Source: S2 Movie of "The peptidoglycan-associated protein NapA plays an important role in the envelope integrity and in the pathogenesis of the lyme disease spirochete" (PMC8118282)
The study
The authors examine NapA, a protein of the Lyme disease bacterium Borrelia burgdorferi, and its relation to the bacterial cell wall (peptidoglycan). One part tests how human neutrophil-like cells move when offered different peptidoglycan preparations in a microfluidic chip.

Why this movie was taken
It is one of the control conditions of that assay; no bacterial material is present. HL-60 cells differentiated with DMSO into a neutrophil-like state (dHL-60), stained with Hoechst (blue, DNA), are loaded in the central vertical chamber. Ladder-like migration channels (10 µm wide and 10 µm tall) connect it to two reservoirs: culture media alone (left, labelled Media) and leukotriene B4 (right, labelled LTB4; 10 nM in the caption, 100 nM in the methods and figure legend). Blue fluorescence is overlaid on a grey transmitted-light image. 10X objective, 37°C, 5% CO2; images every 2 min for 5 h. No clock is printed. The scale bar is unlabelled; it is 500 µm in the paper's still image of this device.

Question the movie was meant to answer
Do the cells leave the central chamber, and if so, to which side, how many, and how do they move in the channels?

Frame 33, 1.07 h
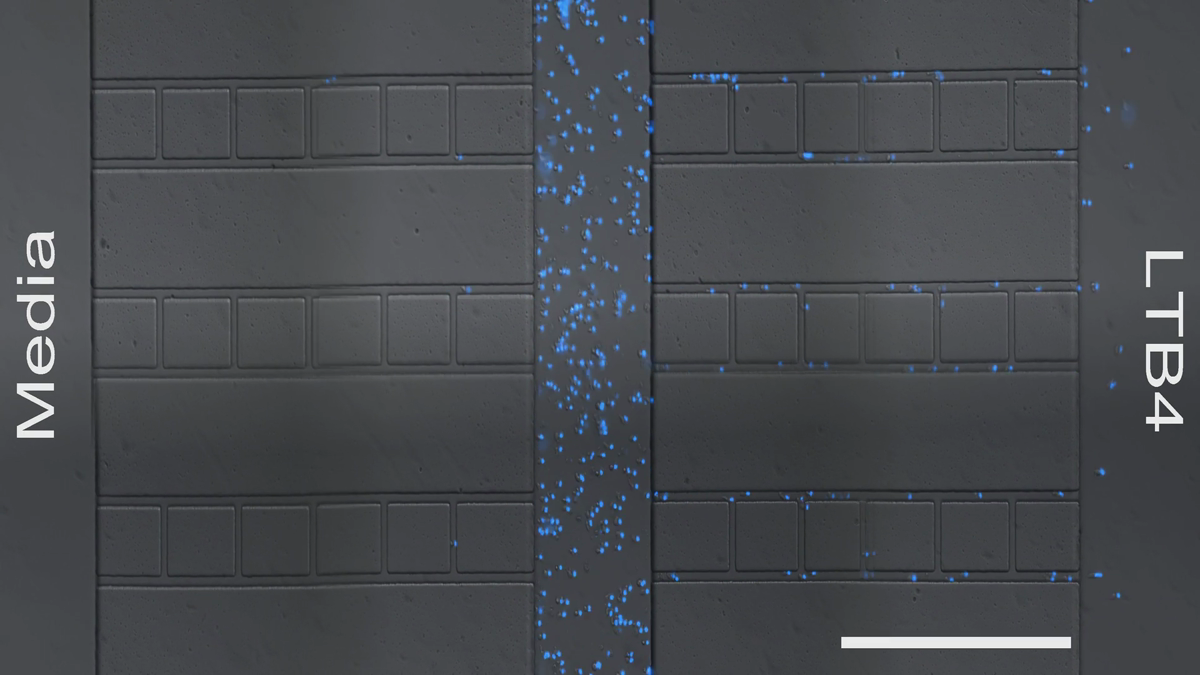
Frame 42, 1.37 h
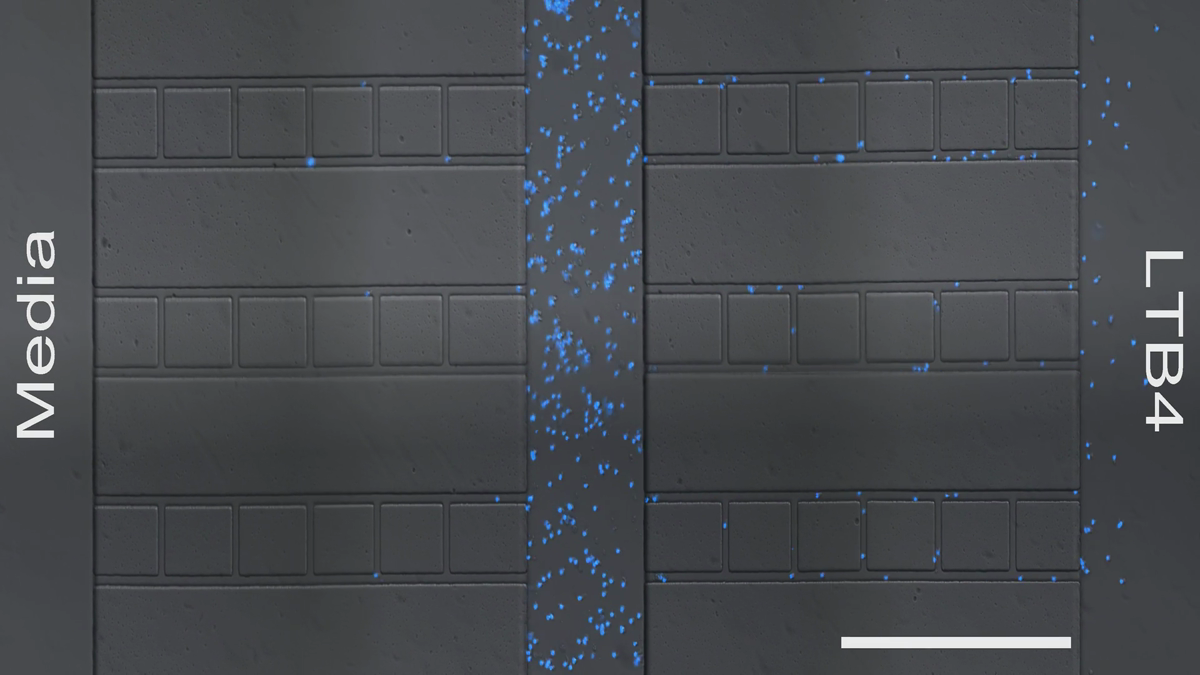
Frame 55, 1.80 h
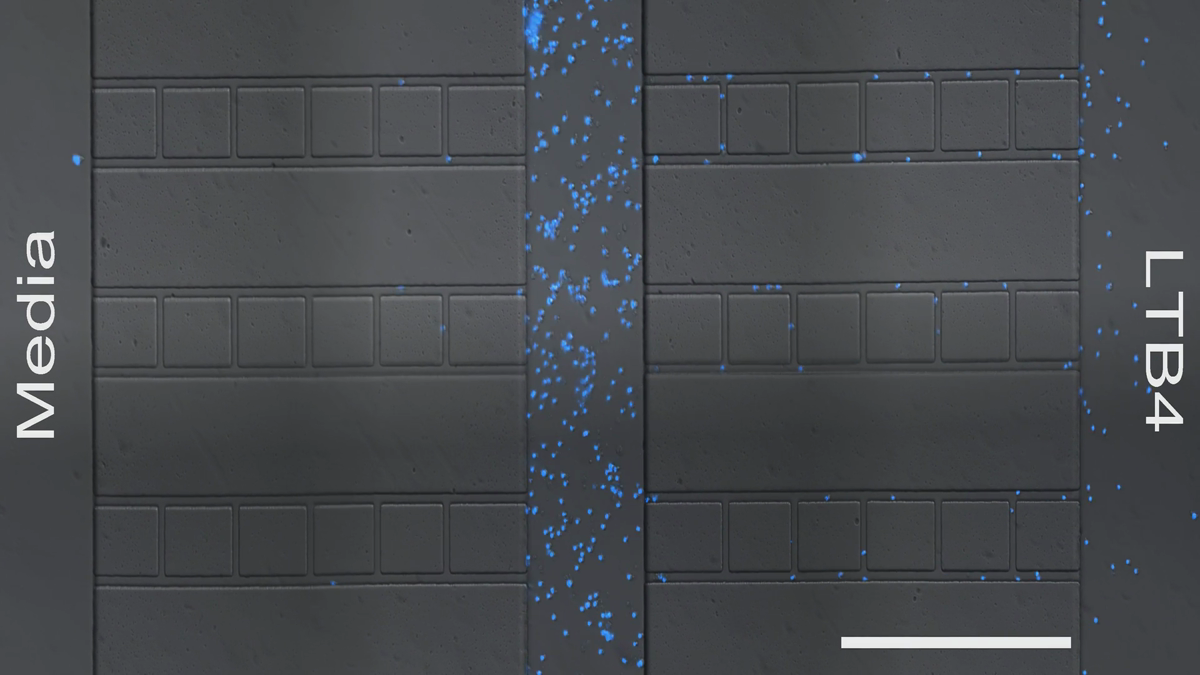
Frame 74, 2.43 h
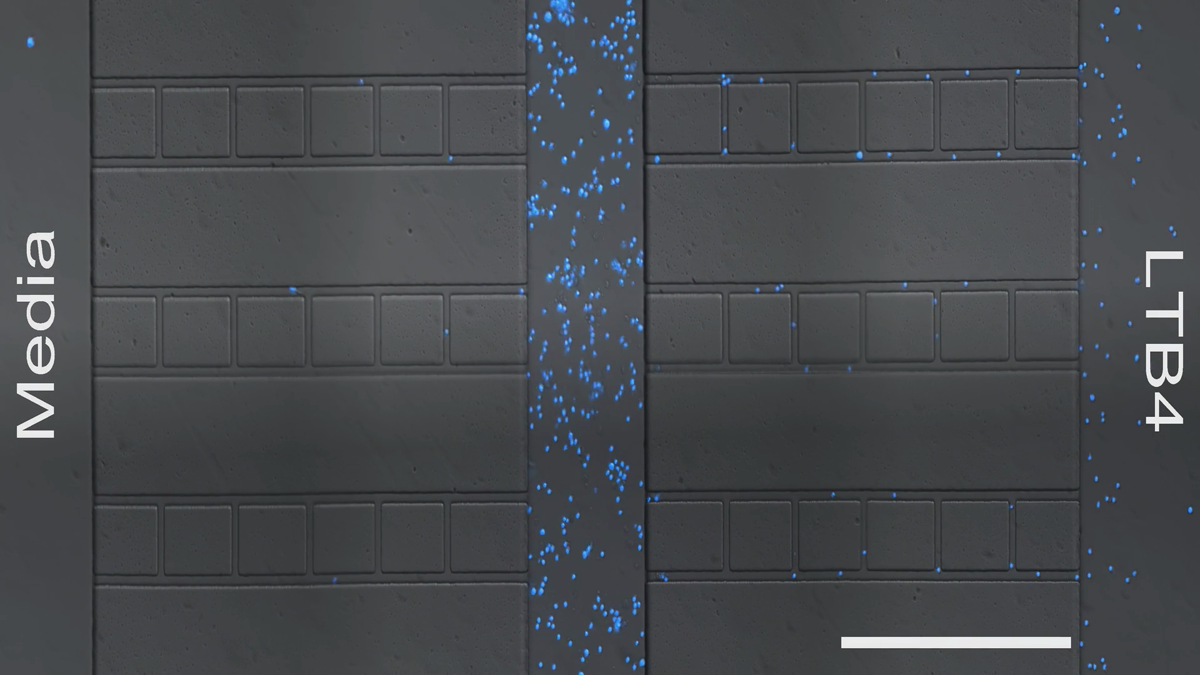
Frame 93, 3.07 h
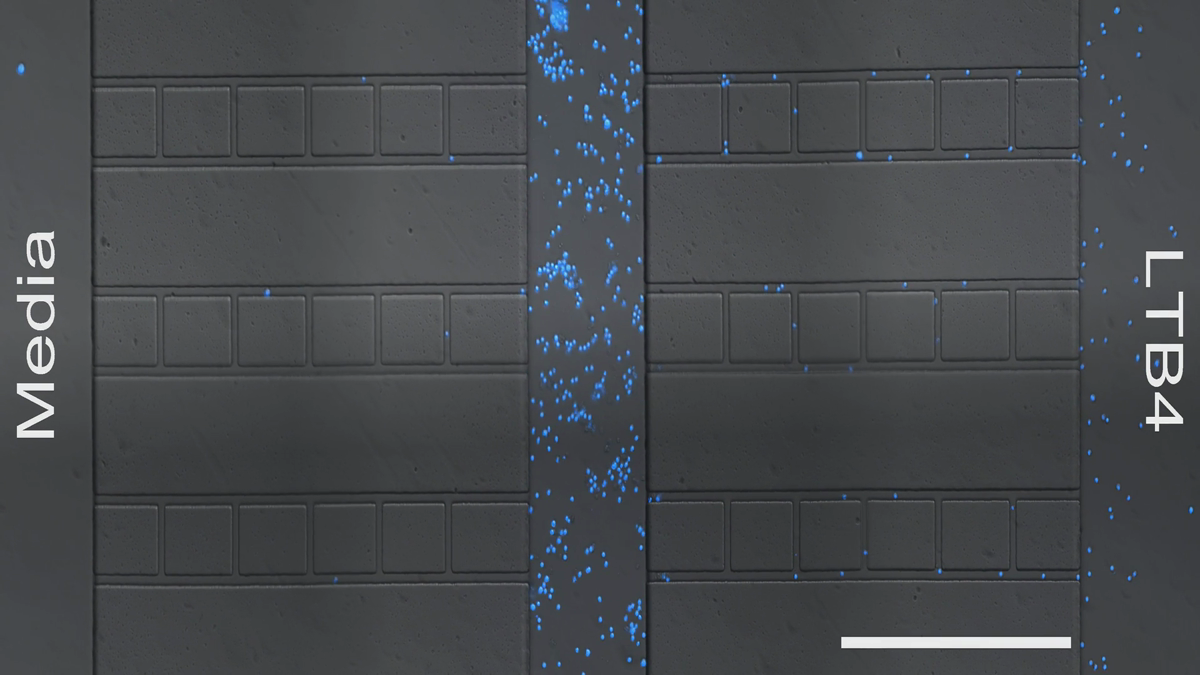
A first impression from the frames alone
Recruitment stops about an hour before migration stops, so these may be two separate shut-offs. Adding channel and reservoir counts toward LTB4 gives roughly 80-85 cells recruited by 1.07 h, 85 at 1.37 h, 85-90 at 1.80 h, and 90 at 2.43 h and after. Net recruitment is therefore almost complete by about 1.1 h. Cells already in the channels keep crawling and emerging until about 2.4 h, while many cells remain in the chamber. The later fall in channel occupancy is mostly emptying, not death or retreat. Inference: a limited responder subpopulation was used up, the guidance reaching the chamber mouth faded early while it persisted deeper in the channels, or chamber cells adhered or lost polarity sooner than confined ones. The notes describe entry lagging exit but do not separate these two events.

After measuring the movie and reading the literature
Neutrophil-like cells lose movement in all conditions
Entry of neutrophil-like cells into the LTB4 channels tapers between about one and two hours rather than stopping at one, and in 6 of 6 movies opened, including plain medium, most cells then slow to a near halt between about 1.2 and 3 hours, so two separate shut-offs are not needed; the cause is untested.

Neutrophil-like cells leave the central chamber strongly toward LTB4. The first reader saw recruitment end at about 1.1 h while channel cells kept crawling until about 2.4 h, and proposed two separate shut-offs. The tests that would settle cause (renewing LTB4 or cells mid-run, reduced illumination, a gradient tracer, viability) cannot be done on these files, so only timing is judged here.

The counts are good. Segmentation with walls located in every frame gives 75 cells on the LTB4 side at 1.0 h, 82 at 1.1 h, 88 at 1.4 h, 93 at 1.8 h and 96-97 from 2.0 h. The sharp end is not there: 80% of net recruitment is complete at 1.07 h, 90% at 1.47 h and 95% at 1.83 h. Kymographs show roughly ten new entrants between 1.1 and 1.9 h, by eye. The quickest cells need about 0.7 h to cross a channel, so exits must trail entries; the observed lags are 0.74 h at half rise and 0.5 h at 90%. Such a lag needs no second mechanism.

What is seen plainly is a loss of movement. Late entrants travel and then halt in mid-channel at scattered positions; 35 nuclei never leave the channels. Last movements are spread over about 1.0-2.5 h, and a few cells creep on. The same slowing is present in 6 of 6 movies opened, media-only included, and in 4 of 4 remeasured independently, although it ends later in S3 and S6. LTB4 is therefore not required for it. Whether one cause acts in all movies is inference.

Some measurements go against a single decline. In LTB4 net entry falls from about 64 to 28 cells per hour around 1 h, when 0.95 of chamber nuclei still move. Chamber cells begin to slow slightly before the far half of the channels, though they finish later. The near half stills before the far half, which slow cells left behind could produce. A contribution from gradient stabilisation or limited responders is not excluded.

The source paper gives endpoints, pattern counts and pooled velocities, without a time course. A recruitment plateau at about 90 min was published for primary neutrophils in 2017 (PMC5507070). The chip's own paper models gradients as present at 5 h (PMC6422936). What remains is a caution about this assay: in the movies opened, the last two hours contain little migration.

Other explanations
1) Gradient stabilisation limits entry (Chandrasekaran 2017), then a general arrest. Fits the early taper; cannot by itself explain slowing in media-only. About 35% as a contributor.
2) Used-up responder subpopulation. For: about 235-265 nuclei stay in the chamber. Against: late entrants keep arriving; the 2017 study ruled it out for primary neutrophils in its own device. About 20% as a contributor.
3) Guidance faded at the mouth but persisted deeper. For: in LTB4 the near half stills earlier (0.65 vs 0.99 moving at 1.2-1.4 h; correlation 0.59 vs 0.22). Against: slow cells left behind would look the same; fMLP shows little such difference; modelling of this chip has gradients present at 5 h; late entrants still run up-channel. About 10%.
4) Chamber cells lose motility sooner than confined cells. For: slightly earlier onset than the far half. Against: the difference is small, chamber cells are denser (raising chance correlation), and they finish slowing later than channels at 2.4 h in LTB4, fMLP and media (S5: later than near half only). About 10% as a contributor.
5) Hidden cells, dye fading or reservoir exchange out of frame. Could shift totals by several cells; brightness is steady and frozen nuclei are directly visible. About 5%.
Contributors are not mutually exclusive.

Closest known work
PMC5507070 (opened in part; Chandrasekaran 2017), the nearest: Hoechst-stained human neutrophils moving to fMLP reservoirs reach a recruitment plateau at about 90 min despite a persisting gradient; subpopulation, scavenging and stop-signal explanations were ruled out in favour of gradient stabilisation. Same: early plateau with cells in reserve. Differs: primary cells, fMLP, short channels; no arrest inside channels in the passages read, and it states the plateau falls within the time neutrophils stay motile.
PMC6422936 (opened, passages): same chip, dHL-60; gradients form in <15 min and are modelled as present at 5 h; Fig 3 is captioned as reservoir counts over 5 h (figure not viewable here). 
PMC7804120 (opened, passages): arrest is one of four dHL-60 patterns in tapered channels, linked to constriction.
PMC11468280 (abstract only): Hoechst toxicity and phototoxicity as a long-standing concern; a lead only.
Left as new: a slowing to near halt shared by all conditions opened, including medium alone, in this chip; not found in the passages read, and plausibly technical.

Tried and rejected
Automatic crossing counts at mouth and exit: too fragmented, net sums did not match the count change, not used. Two scripts returned nothing and were rewritten. Whole-image registration left offsets of several pixels, replaced by per-frame walls. The chamber alignment window in a check gave occasional large false shifts; chamber values late in that call (0.2-0.5 moving) are therefore uncertain and were remeasured in a check for four movies only. S6 has one reservoir arrival, too few to test the lag. My first draft said chamber cells do not slow before confined ones; the onset data do not support that and it is narrowed. Viability was not measured, so 'not death' is untested.

